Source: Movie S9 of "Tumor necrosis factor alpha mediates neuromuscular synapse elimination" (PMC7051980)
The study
The authors ask whether the cytokine TNFα plays a part in the postnatal removal of surplus motor axon inputs from muscle fibres, using mice and a motoneuron–muscle coculture.

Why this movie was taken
It belongs to the coculture tests, in which two motoneurons contact one muscle cell and only one of them is activated by light. Motoneurons from E13.5 rat spinal cord were plated on differentiated primary mouse muscle cells, here from TNFα knockout (TNFα-/-) mice. Red: motoneuron expressing ChR2-mCherry, a light-gated channel. Green: motoneuron expressing YFP, without the channel. The muscle cell carries no stated label. Pulsed blue light (about 470 nm, 2 Hz, 5 ms pulses) was given to the soma of the ChR2 neuron, and the distal regions of the two axons were then imaged. Frames are maximum projections of confocal z-stacks (1 µm steps), one every 10 min; 7 frames, so about 60 min in total. Single merged panel; no clock or scale bar visible in the frames seen.

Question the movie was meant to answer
How do the red and green axons on a TNFα-deficient muscle cell behave after light stimulation of the red neuron?

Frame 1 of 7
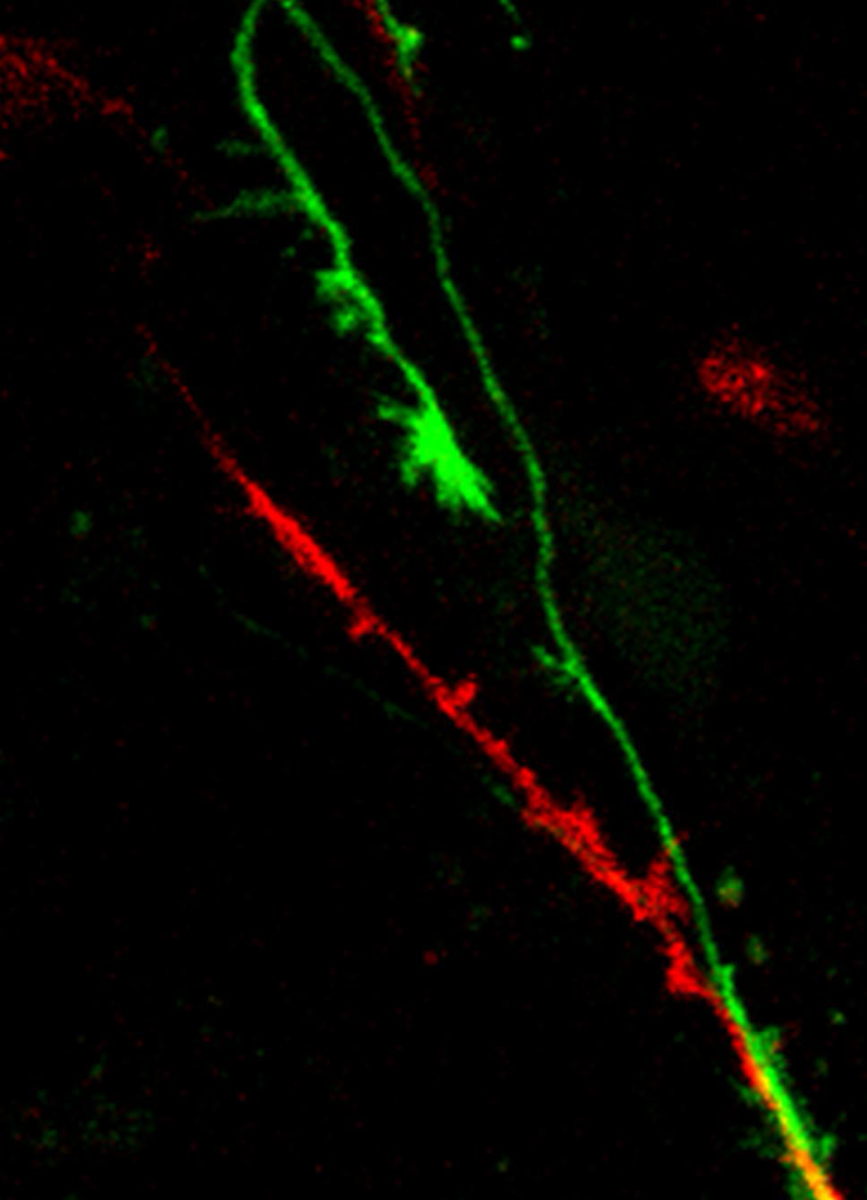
Two spinal motoneurons share one muscle cell here, a dish version of the newborn neuromuscular junction, where several motor axons first innervate each fibre and all but one later withdraw. In muscle, that choice depends on relative activity: axons compete for territory, and signals released by the fibre are thought to help maintain some inputs and destabilise others. The experiment activates only the ChR2-mCherry neuron at its soma and asks how both axons behave when the muscle cannot supply TNFα. The neurons come from rat, so they may still make their own.

At this starting point, both axons are intact and look growth-competent. One YFP branch ends in a broad growth cone fringed with spiky, probably actin-rich filopodia, while small side protrusions line the shaft behind it. A second, thinner YFP process runs on to join the ChR2 axon, and the two signals overlap there; in a projection, this shows close alignment but not proven contact. The ChR2 axon carries irregular swellings and short lateral protrusions, and its thin, faint far end may be a tapering tip or a segment leaving the imaged depth. The muscle cell is unlabelled, so synapses and its response cannot be seen. One frame cannot tell advance from retraction.

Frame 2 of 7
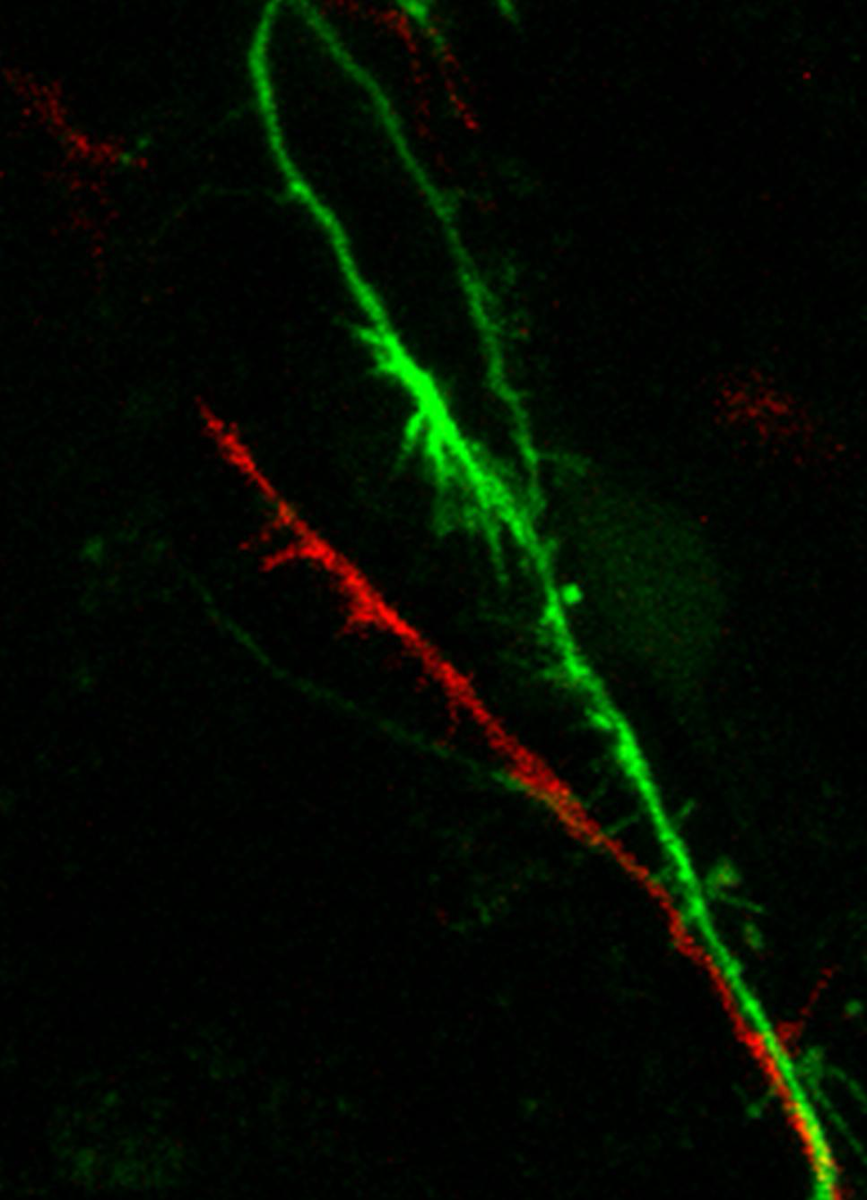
The YFP motoneuron is extending: over ten minutes its free growth cone has reached the neighbouring YFP process and now seems to run along it. The gap has closed, and the shared shaft beyond the meeting point is thicker and fringed with filopodia. Adhesion between neurites probably guides this, with new actin protrusions pulling the tip forward, although a swelling of the existing shaft could add to the thickening. Fine YFP filopodia also reach toward the ChR2 axon.

The ChR2 axon remains continuous and motile. Its swellings near the YFP shaft have flattened while new side protrusions have formed nearer its far end, so it is redistributing membrane and cytoskeleton. The faint thread beyond that end is gone, and the axon now stops at a clearer tip. That could be slight retraction, or the thread leaving focus, since the field has shifted a little.

Neither axon clearly withdraws yet, and one interval cannot link this behaviour to stimulation or missing muscle TNFα.

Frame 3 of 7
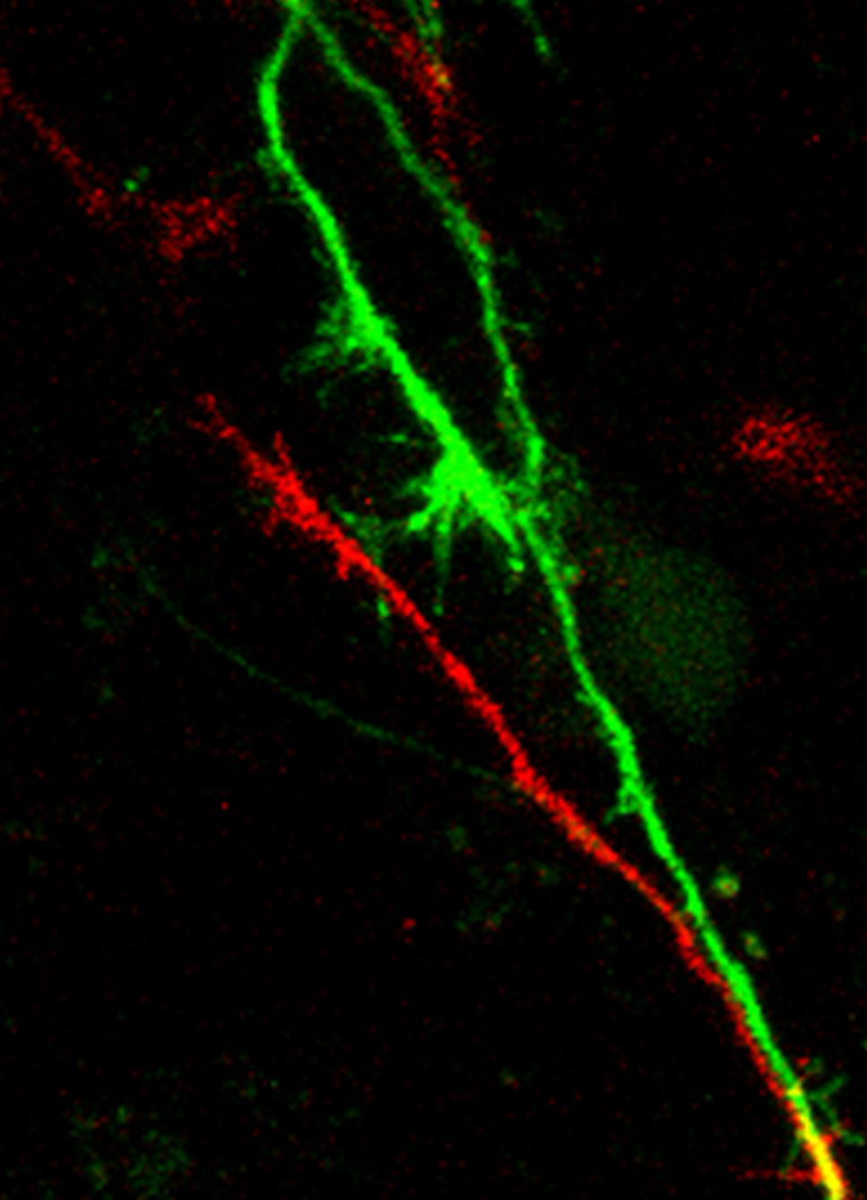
The YFP growth cone has paused on its neighbour and is now exploring sideways. Its leading end has gathered into a compact, spiky hand with a distinct blunt tip beside the other YFP process. The shared shaft beyond remains about as thick as ten minutes ago but has lost much of its filopodial fringe, so the alignment I described earlier is holding while its surface quiets. Growth cones commonly pause and spread this way, probably as actin-driven protrusion outpaces microtubule advance.

Filopodia from this hand now reach the ChR2 axon, where faint YFP patches lie against and just across it; a projection cannot prove contact. A second filopodial cluster has enlarged on the YFP shaft behind.

The ChR2 axon has dropped its earlier side branches, swollen closer to its end and formed a small forked tip. That tip has held its position, which argues against continuing retraction. Ahead of it, a fainter ChR2 process of unknown origin now ends in a ragged, spread tip, still separated from the axon by a clear gap. Both axons are remodelling locally, and neither is being eliminated so far.

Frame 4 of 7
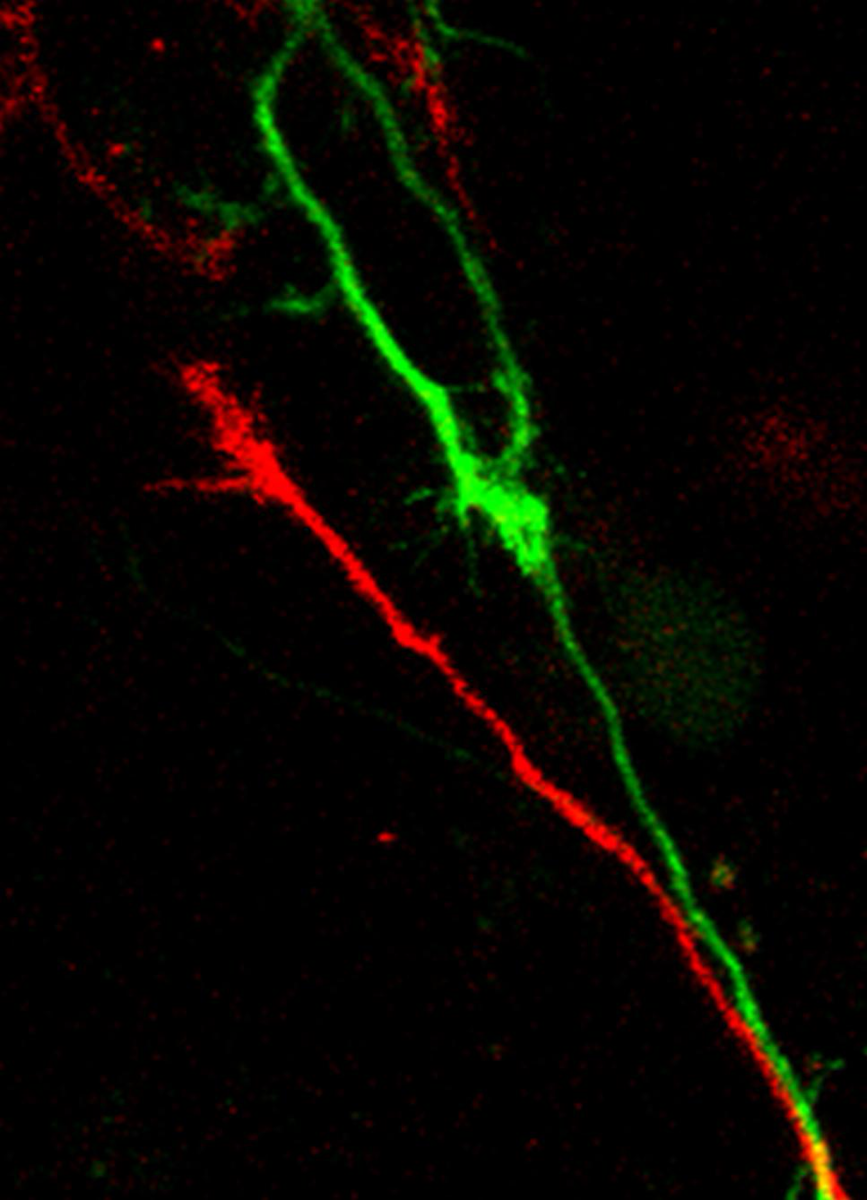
The YFP growth cone has turned away from the ChR2 axon and consolidated on its YFP neighbour. Its spiky hand has condensed into a dense mass against that process, while the filopodia facing the ChR2 axon have shortened and the YFP patches on it are gone, so that contact, if real, was transient. The neighbouring process now bends toward the mass and a fine strand bridges the two shafts, suggesting adhesion and perhaps tension between them. The shared YFP shaft just beyond the mass has lost the thickness it had held, narrowing by about a quarter over much of its length. The ChR2 axon beside it stays sharp, so this is more likely a pull-back of membrane and cytoplasm toward the mass than a focus change. The filopodial cluster farther back has resolved into thin side branches.

The ChR2 axon has broadened its end into a growth cone, with a long side filopodium and a slightly advanced tip that narrows the gap to the other ChR2 process. It is exploring rather than withdrawing, with probably renewed actin-driven protrusion. Neither axon shows elimination, but this movie alone cannot attribute that to missing muscle TNFα.

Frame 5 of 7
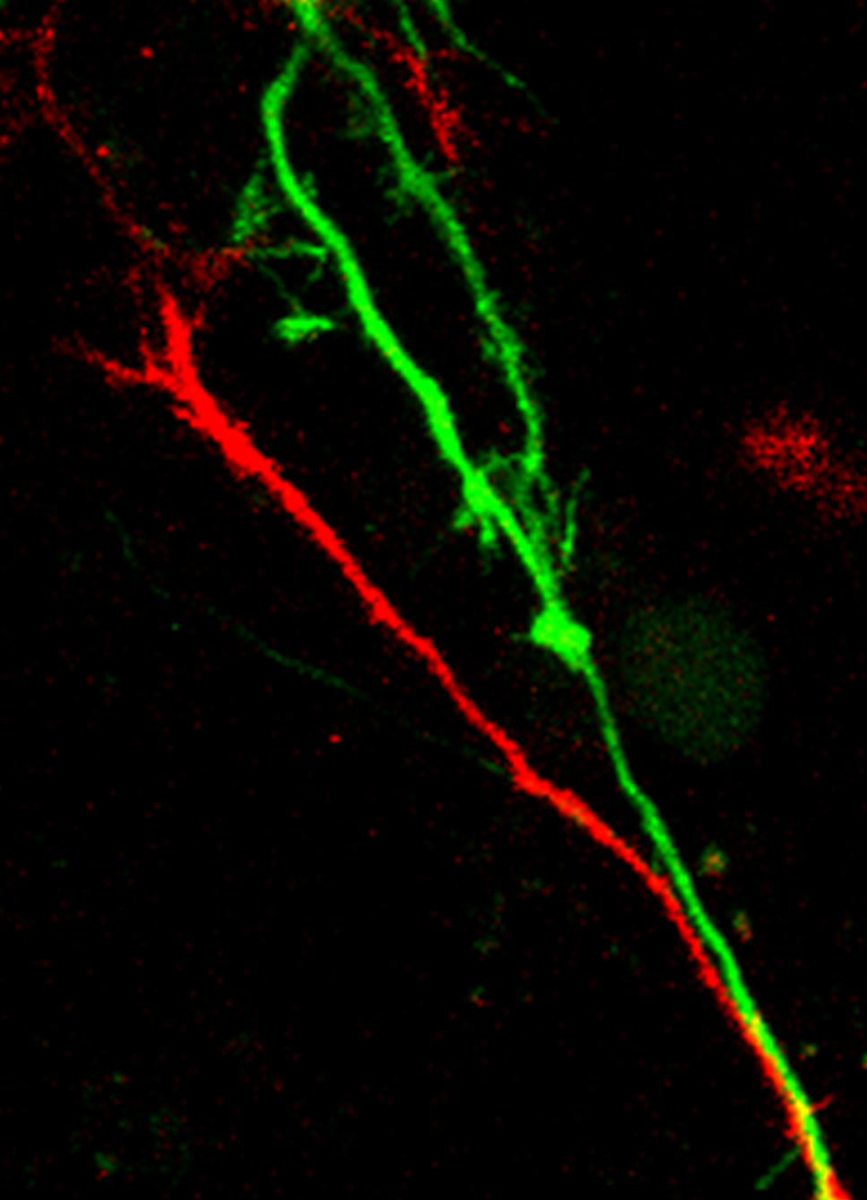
Both axons are now advancing. The YFP growth cone has resumed travel along its neighbour: the spiky mass has become a compact knob well farther along the shared shaft, with bright, thicker axon laid down behind it and a thinner process ahead. Growth cones on other neurites often streamline this way, probably because adhesion couples actin flow to the partner surface and gives traction, though a travelling bolus of cytoplasm could look similar. Fine protrusions and bridging strands left behind suggest the two YFP processes still adhere there. Farther back, the YFP side branches have grown, one with a fan-shaped end and another reaching the fainter ChR2 process, where contact is unproven.

The ChR2 growth cone has split into two arms. One has advanced far enough to meet that fainter ChR2 process in projection, closing the gap between them, and the other extends outward. The broad region the growth cone occupied before has narrowed into shaft while the axon farther back keeps its width, probably as microtubules consolidate the new growth. This further weakens my earlier suggestion of slight retraction; neither axon is losing ground.

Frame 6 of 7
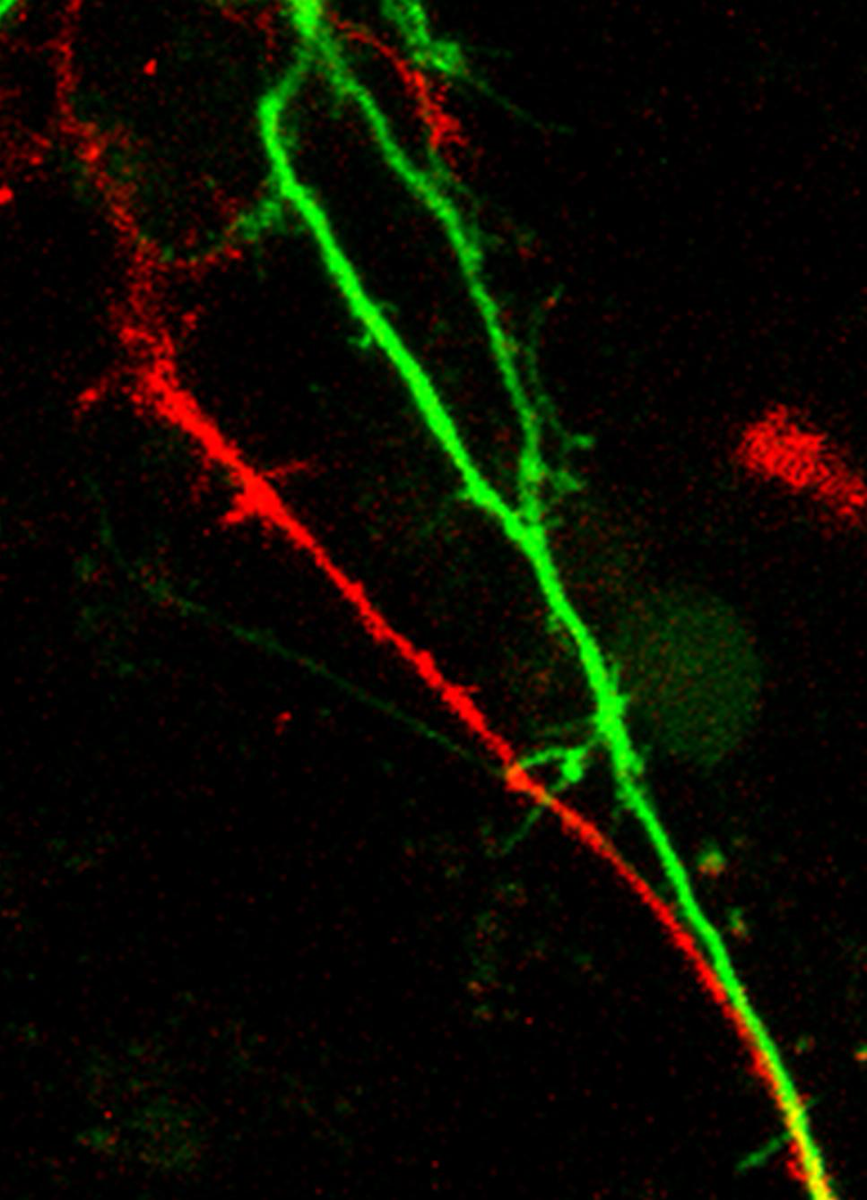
The YFP growth cone has moved farther along its neighbour and now also sends a branch toward the ChR2 axon. The knob has dispersed, leaving thick shaft past its old position, while a new branch with a small expanded end reaches the ChR2 axon and finer threads cross its path. The branch meets it where a faint YFP thread, already aligned with the axon, leaves it; this may offer a route across, though contact remains unproven. An actin wave travelling along an existing axon could also thicken the shaft, as such waves do in cultured hippocampal neurons [PMC4805541], so true tip growth is not certain. Farther back, most YFP side branches have withdrawn, but one persists as a thin strand reaching the fainter ChR2 process.

The ChR2 axon's recent forward growth has changed form: its outward arm has shortened and its other arm has faded into a diffuse strand continuous with the now stronger ChR2 process beyond. That could be retraction, or extension along that process out of focus. A new swelling with side filopodia on its shaft shows continued remodelling, and neither main axon has withdrawn.

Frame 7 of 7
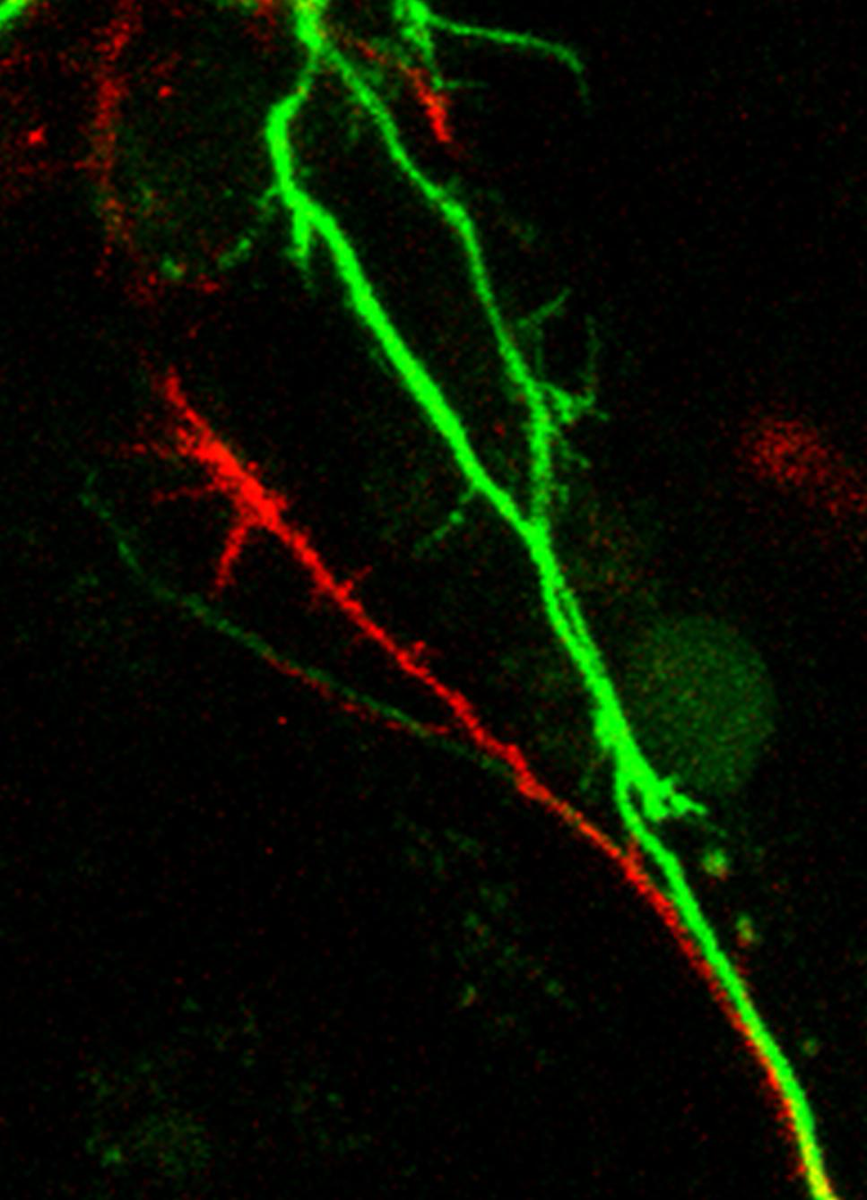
The YFP growth cone has continued along its neighbour and now splays away from it into a blunt, branched tip facing away from the ChR2 axon. Two strands with a narrow gap between them are visible behind this tip, so true growth along the neighbour now seems more likely than the actin wave or cytoplasmic bolus I considered. The branch that reached the ChR2 axon has withdrawn, so that encounter, too, was not stabilised.

The ChR2 axon has lost the diffuse strand beyond its main tip, favouring local withdrawal or focus loss over extension. Yet its main end holds nearly the same place, with a longer side filopodium, and a thin ChR2 process now follows the faint YFP thread, probably a new branch using it as a track.

After about an hour, both axons remain and still explore. That fits a lack of elimination without muscle TNFα, but only comparison with wild-type muscle and unstimulated cultures can establish the cause.

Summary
Two rat motoneurons share a TNFα-deficient muscle cell, a reduced version of the newborn junction where several axons compete for one fibre. Only the ChR2-mCherry neuron was stimulated, and both axons kept remodelling for about an hour.

At 0 min a free YFP growth cone lay between its YFP neighbour and the ChR2 axon. It reached the neighbour by 10 min and the shared shaft thickened ahead of it. At 20 min it explored toward the ChR2 axon, and at 30 min it condensed back onto the neighbour as the shaft beyond thinned again. It then travelled along that process (40–50 min) and splayed from it at 60 min. Its front moved roughly a quarter of the field length in all, most of it after 30 min. Adhesion and actin-driven traction probably power this movement. A YFP branch reached the ChR2 axon at 50 min but was gone by 60 min.

The ChR2 axon smoothed its shaft and built a growth cone by 30 min. It split into two arms at 40 min, one meeting a fainter ChR2 process in projection. That link became diffuse at 50 min and was lost by 60 min, while the main end held. By 60 min a thin ChR2 process followed a faint YFP thread.

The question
On this TNFα-deficient muscle cell, both axons persist and keep exploring after stimulation of the ChR2 neuron. The YFP growth cone advances along its neighbour. The ChR2 end broadens and makes at most a modest net advance, or a slight loss if its faint starting tip counts. Otherwise, what withdraws is fine branches, filopodia and part of the ChR2 extension. Frames 1, 4 and 7 show this best, while frames 3 and 6 show brief YFP approaches to the ChR2 axon.

The movie answers the descriptive question clearly for this pair over an hour, but the causal one only partly. It has no wild-type muscle, unstimulated control or pre-stimulation period, and synapses are not visible. The paper's companion films on muscle not described as TNFα-deficient give a useful contrast: in Movie S8 the far part of the YFP axon beads, breaks and pulls back, and in Movie S7 the YFP axon fragments. Neither happens here, but these are single examples. Later elimination remains possible, and the rat neurons may make their own TNFα.

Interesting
First, the YFP growth cone settles on a YFP process but makes only transient approaches to the ChR2 axon (frames 3, 4, 6 and 7). This could reflect selective adhesion between branches of one neuron, or contact repulsion by the active axon. A general aversion is less likely, because other YFP processes stay aligned with ChR2 ones: the faint thread runs along the ChR2 axon throughout, as does the shared bundle. The pattern is visible, but the preference is uncertain from one pair. Tracing both processes to their somata and comparing encounters with and without stimulation would test it.

Second, the ChR2 axon loses most protrusions along its shaft by frame 4 while its end becomes filopodia-rich; some return on the outer shaft by frames 6 and 7, so the shift is partly reversible. Activity, perhaps through calcium, might move actin assembly toward the tip. I am fairly sure of the change, not its cause; calcium and F-actin imaging before and after light would help.

Third, a thin ChR2 process appears along the faint YFP thread in frame 7. It may be a new branch using that neurite as a track, or a strand peeled from the axon or brought into focus. One frame gives low-to-moderate confidence; longer, faster imaging with single z-planes and adhesion blockade could test it.

